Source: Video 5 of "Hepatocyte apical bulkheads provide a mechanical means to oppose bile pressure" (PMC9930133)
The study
The authors study bile canaliculi, the narrow lumina that neighbouring hepatocytes form between their apical surfaces. Apical bulkheads are extensions of the apical membrane that contain F-actin, cross the lumen and connect the two facing cells. The authors test whether bulkheads have a mechanical role.

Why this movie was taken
It is one of the laser ablation experiments, in which an individual bulkhead is targeted with a pulsed 800 nm femtosecond laser. The cells are mouse hepatocytes differentiated in culture for 5 days from E13.5 hepatoblasts (C57BL/6JOlaHsd); in this culture the canaliculi stay closed. Grey signal is SiRactin, a live label for F-actin, which outlines the canaliculus and its bulkhead. Single view, live confocal imaging at 4 Hz, played at 5× speed. The printed clock runs from −5 to 9 s; zero is presumably the laser pulse, though the paper does not say so. Scale bar 5 µm.

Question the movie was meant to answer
Does the shape or width of the canaliculus change when a bulkhead is targeted with the laser, and if so where, how soon and in what way?

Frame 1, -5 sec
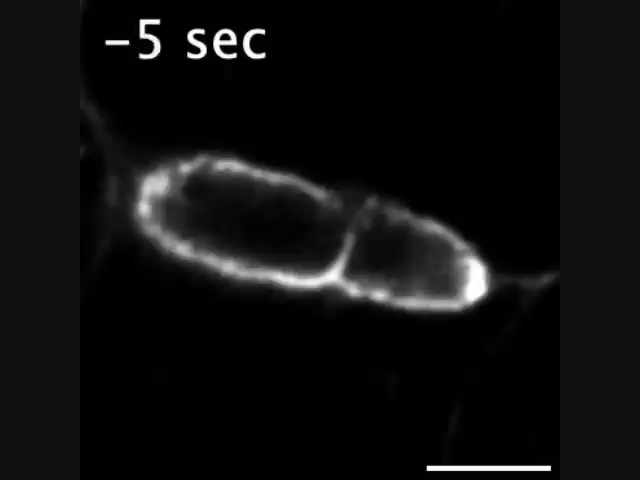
Two neighbouring hepatocytes enclose a bile canaliculus here, a sealed lumen between their apical surfaces. Hepatocytes in general pump bile salts and ions into this space, water follows by osmosis, and because these canaliculi stay closed, pressure can build up against the apical membrane and its actin cortex. Tight junctions seal the lumen where the two apical surfaces meet. SiRactin shows the cortex as a nearly continuous rim, about 14 µm long and up to 4 µm wide from cortex to cortex, with dense F-actin at both tips, where faint lines of cell–cell contact lead away.

One bulkhead spans the lumen off-centre, dividing this optical section into a longer and a shorter compartment. In electron-microscopy reconstructions, bulkheads are two apical processes sealed to each other by tight junctions, and the lumen stays continuous past them (PMC8329733), so the two compartments probably connect above or below this plane. The bulkhead's F-actin merges strongly with one wall in a Y-shaped root and becomes faint toward the opposite wall, where the cortical label is also weak, perhaps because the attachment leaves the focal plane. Both walls bend slightly inward at the bulkhead and bow outward on either side, as expected if it ties the two cells together against pressure. Shape alone cannot prove tension, though. Cutting the bulkhead tests this: if it carries load, the walls should move apart there first.

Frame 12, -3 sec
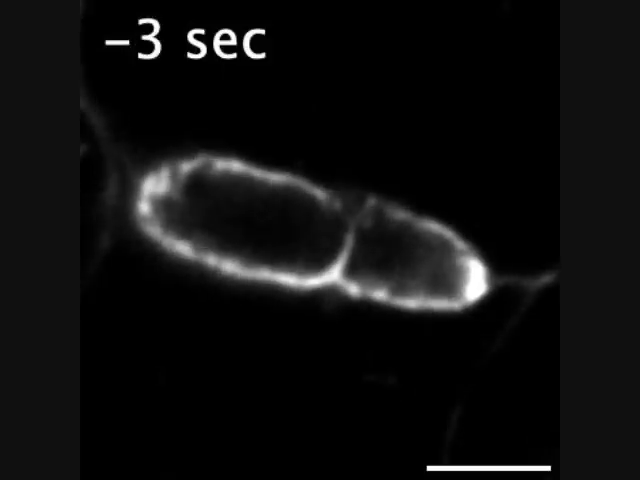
The canaliculus is at mechanical steady state: over these two seconds the walls, both tips and the bulkhead keep their positions, and the lumen neither widens nor shortens. This is reasonable because bile secretion usually changes lumen volume over minutes, and cortical actin typically turns over in tens of seconds, so pressure, cortical tension and any pull from the bulkhead can stay balanced on this timescale. Stillness does not show how large those forces are; a slack bulkhead in an unpressurised lumen would also sit still. It does give a quiet baseline, steady to about 0.03 µm, so a fast wall displacement after the laser pulse could not be put down to ongoing drift or contraction.

The bulkhead's F-actin runs into a faint fork whose branch reaches the weakly labelled wall, and its brightness does not change over the interval. This favours attachment to both cells, with far less in-focus actin at the second one.

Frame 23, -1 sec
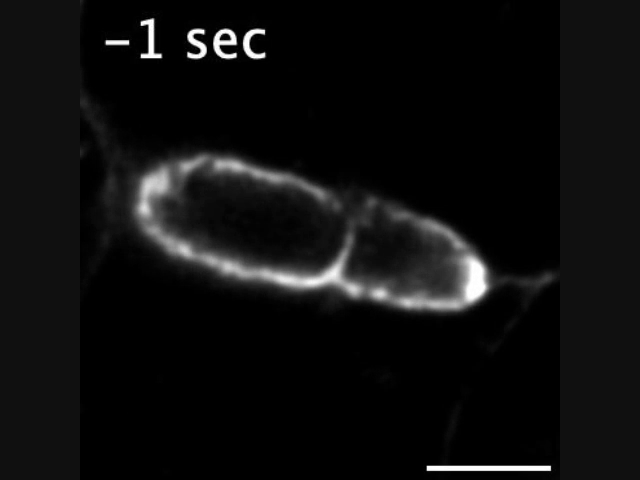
The canaliculus is still in mechanical balance just before the expected laser pulse: both walls, the two tips and the root of the bulkhead hold their positions, so the lumen has neither widened nor lengthened. The inward bends where the bulkhead meets the walls also persist. The quiet baseline now covers about four seconds, so any slow drift from secretion or cortical contraction is too small to resolve on the timescale of the coming test.

The bulkhead keeps its F-actin: the strand is as bright as at the start and its fork still reaches the weakly labelled wall, changing slightly in texture but not in total signal. The imaging itself is therefore not noticeably bleaching or weakening the link, and nothing suggests that it is detaching from either cell.

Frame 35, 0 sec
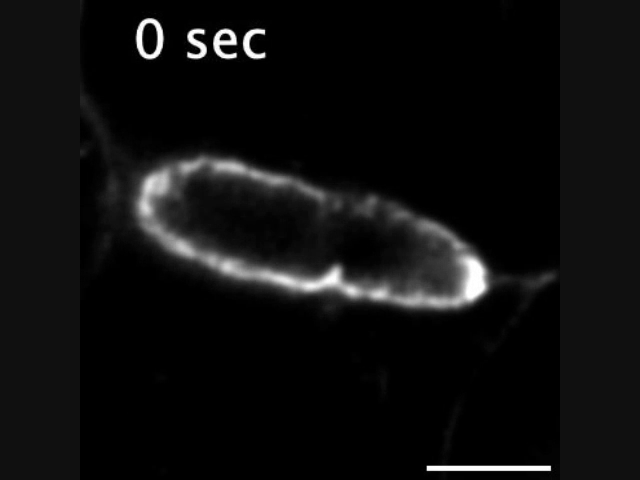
The laser severs the bulkhead and the canaliculus opens at that spot at once. Within one image interval, 0.25 s, the F-actin strand goes from complete to a short stump at its root, far faster than ordinary actin turnover. In the same step both walls move outward there: the strongly labelled wall by 0.15–0.2 µm at the root, the weakly labelled wall by about 0.1 µm beside the lost fork. Together they widen the site by roughly 0.2–0.3 µm, against a baseline steady to about 0.03 µm.

The movement fades to nothing about 1.5–2.5 µm away and stays for the rest of this interval, as expected if a tether that held the two hepatocytes together against luminal pressure has been released. Elsewhere the lumen does not balloon. The longer compartment and both ends instead become narrower, by only about 0.05–0.1 µm, which could be fluid shifting toward the widened site or leaving the lumen.

SiRactin is also bleached beside the target, where the haze drops sharply, so the displacement exactly at the fork is uncertain. Bleaching alone would not move the strongly labelled wall, however. A push from laser heating should reverse quickly, and this does not. The stump keeps its length and still points inward.

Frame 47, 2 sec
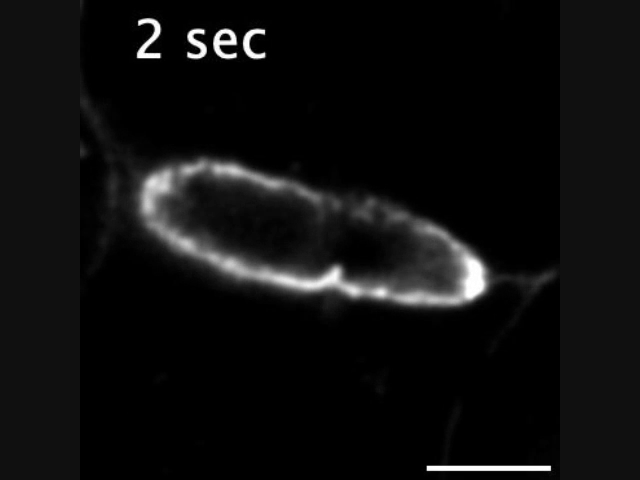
The canaliculus now begins to shrink as a whole, after its fast local widening. Over these two seconds both compartments lose about 0.16 µm of width and the outlined section loses about 5% of its area. The tip of the longer compartment retracts by a little under 0.1 µm and the actin-dense tip by less. The change is gradual and as strong far from the bulkhead as near it, so it is a different process from the sudden release. A fall in pressure is the likeliest explanation, probably through a leak opened by the laser, with the actomyosin cortex closing in on less fluid. Bulkheads carry tight junctions continuous with the belt that seals the lumen (PMC8329733), so cutting one could plausibly breach that seal. A cortical contraction triggered by the laser, or a slight focal shift, would look similar.

The bulkhead site is carried inward with the rest, but it does not snap back: the strongly labelled wall at the root is still about 0.1 µm outside its original position, and the weakly labelled wall runs straighter past the site than before. The F-actin stump keeps its length and inward lean, and no strand reforms, as expected over two seconds.

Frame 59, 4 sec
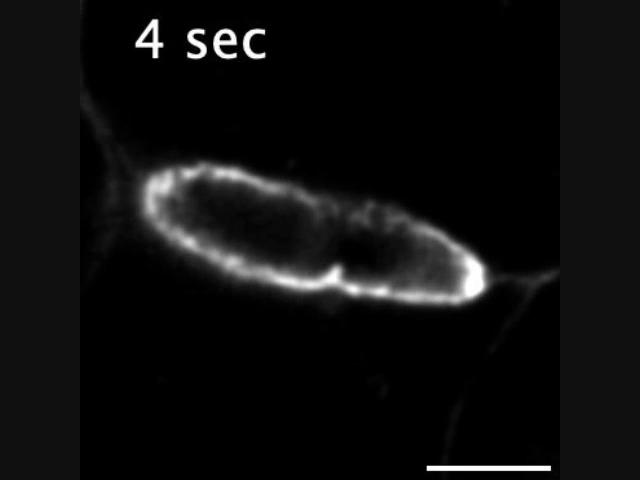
The canaliculus keeps deflating steadily along its whole length. Over these two seconds both compartments lose roughly another 0.16 µm of width, most of it from the weakly labelled wall, and the section loses about 5% more area. The tip of the longer compartment retracts by about 0.06 µm; the actin-dense tip hardly moves. The bulkhead site, at first wider than before the pulse, has now fallen back to or slightly below its original width, so the general shrinkage is masking the local opening. This fits fluid loss with the contractile cortex closing in behind it. A leak is still a guess, and focal drift could add to the change.

The F-actin stump neither shortens nor regrows and still points into the lumen, so its base is probably held up by its own stiff, crosslinked actin rather than by tension across the lumen.

The dim patch around the lost strand has hardly refilled. Dye free in lumen fluid should mix within seconds, so that haze probably comes from cortex above or below the plane, with bleached SiRactin still bound. Bleaching therefore accompanied the cut.

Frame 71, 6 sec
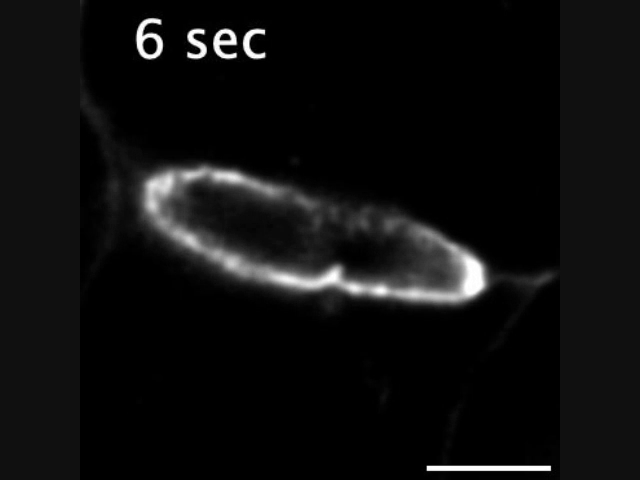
The canaliculus continues to deflate, now losing about 4% of its section area in two seconds. Both compartments narrow by roughly another 0.16 µm, mainly because the weakly labelled wall moves inward, and around the bulkhead site this wall comes in by about 0.2 µm. Both tips nearly hold position, so the lumen is losing width more than length, as expected when its pressure falls and the tips stay anchored at the dense F-actin and the cell–cell contacts. The haze inside both compartments is growing, as it would if cortex above and below the plane closes in on a flattening lumen, though a small shift in depth would do the same.

The F-actin stump still leans inward with unchanged length, and the opposite wall stays speckled, without continuous cortical repair. The dark patch persists while the surrounding haze grows. A faint actin smudge in the cytoplasm behind the root is slightly clearer, but the gain is too small to call recruitment.

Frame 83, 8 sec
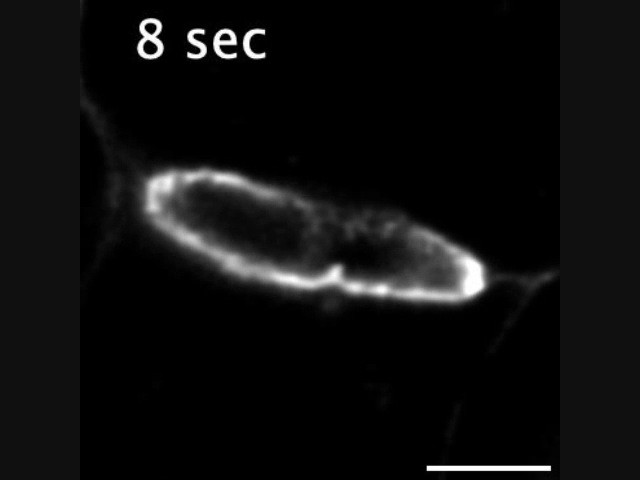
The canaliculus is still deflating, but more slowly: its section loses about 3% of its area over these two seconds. The longer compartment narrows by about 0.15 µm, the shorter one by only about 0.1 µm, and most of the movement is again in the weakly labelled wall. Both tips retract by no more than about 0.03 µm, and the strongly labelled wall moves little. A slowing deflation is what a falling driving pressure would give as fluid leaves. The shape along the weakly labelled wall also keeps a trace of the release: although the whole lumen is narrower, the bulkhead site remains less pinched relative to its flanks than before the pulse.

The F-actin stump is unchanged. About 1.3 µm from it, on the longer-compartment side, a faint curved F-actin band crosses much of the lumen and has been strengthening steadily as the lumen narrows. It could be part of the bulkhead, or folded apical cortex, that lies above or below the plane and is coming into the section. It is too faint and offset to call repair.

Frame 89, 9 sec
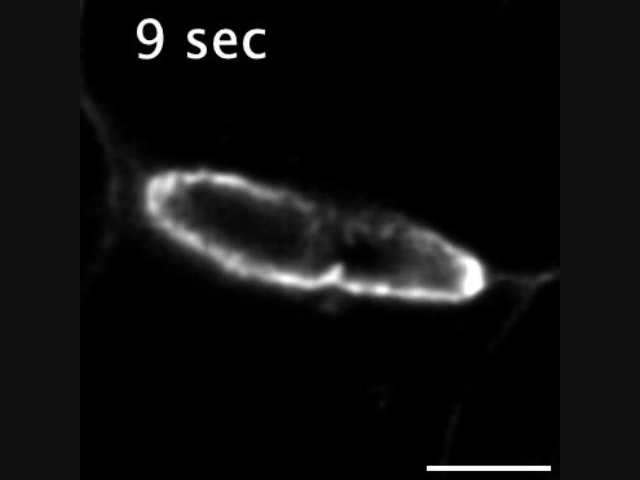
The canaliculus has nearly settled: over this last second its section loses only about 1% of its area, compartment widths change by about 0.03 µm, and both tips and the F-actin stump hold. The weakly labelled wall still creeps inward beside the bulkhead site, so deflation is fading rather than clearly finished. Since the pulse the lumen has lost nearly a fifth of its section area, yet it remains open. Pressure may therefore be approaching a new balance with the cortex, or the opening may be resealing; these frames cannot tell which.

The faint curved F-actin band keeps its place about 1.3 µm from the stump and is as bright as at any time in the movie. It is probably a real structure, perhaps bulkhead or cortex outside the plane, rather than noise. The actin smudge in the cytoplasm behind the root is now about twice as bright as before the pulse. That could be early actin assembly at the damaged base or a slight change of depth. No strand has regrown, so the two hepatocytes remain unconnected here in this plane.

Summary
Two hepatocytes enclose a sealed canaliculus whose shape depends on luminal fluid pressure, the actomyosin cortex and the bulkhead that ties the cells together. From −5 s until the pulse these were balanced: one F-actin bulkhead crossed the lumen, the walls bent inward at it and bowed outward beside it, and nothing drifted. At 0 s the strand was lost within one image interval (0.25 s), leaving a short stump that still pointed inward. In that same step both walls moved outward at the site, widening it by roughly 0.2–0.3 µm.

A second, slower process then took over. From about 1 to 9 s the whole lumen narrowed: both compartments lost about 0.7 µm of width, the tip of the longer one retracted by about 0.25 µm and the actin-dense tip by about 0.15 µm, and the section lost about 18% of its area, more slowly toward the end. Fluid loss through a leak, with the cortex following the shrinking volume, is my leading guess. Focal drift may contribute but is an unlikely main cause, because nothing drifted before the pulse. The bulkhead did not reform.

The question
Yes, in two ways. First, the canaliculus widens locally and immediately. Between the last image with the strand and the first without it, both walls jump outward at the bulkhead, and the movement fades within about 1.5–2.5 µm. This fits release of a tether under tension in a pressurised lumen. Bleaching cannot explain it, since the strongly labelled wall moves too; the exact size at the faded fork is uncertain. Second, the canaliculus narrows along its whole length over the next 9 s, which by about 3–4 s has cancelled the local widening. The site nevertheless stays less pinched relative to its flanks than before.

The companion movies support separating the two. Cutting another bulkhead (Video 4) gives a similar step of about 0.2 µm that lasts, without general deflation. Ablating the apical surface (Video 3) gives deflation over seconds, with no widening in the stretch measured. This movie looks like the first followed by the second, but it is one canaliculus in one plane.

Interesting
1. The canaliculus deflates here but not after the other bulkhead cut. Bulkheads carry tight junctions continuous with the sealing belt (PMC8329733), so this cut may have breached the seal, or the laser may have damaged nearby membrane or triggered contraction. I am confident that the section narrows, but not of the cause. Volume imaging with a luminal dye, an off-bulkhead laser control and myosin inhibition would separate these.

2. The F-actin stump stays upright for 9 s after losing its connection. Its base may be a stiff, crosslinked bundle, or membrane outside the plane may still hold it; the faint band that strengthens about 1.3 µm away hints at such structure. Its persistence is clear; the mechanism is a guess. A membrane label with z-stacks, and ablation after crosslinker depletion, would test this.

3. The bulkhead's F-actin is strong at one hepatocyte and weak at the other before the pulse, yet both walls move on release, so both probably carried load. Unequal contribution of actin is a low-confidence idea, because focus could produce the asymmetry. Mosaic actin labelling with super-resolution imaging would show each cell's share, and cutting near either end would compare their loads.

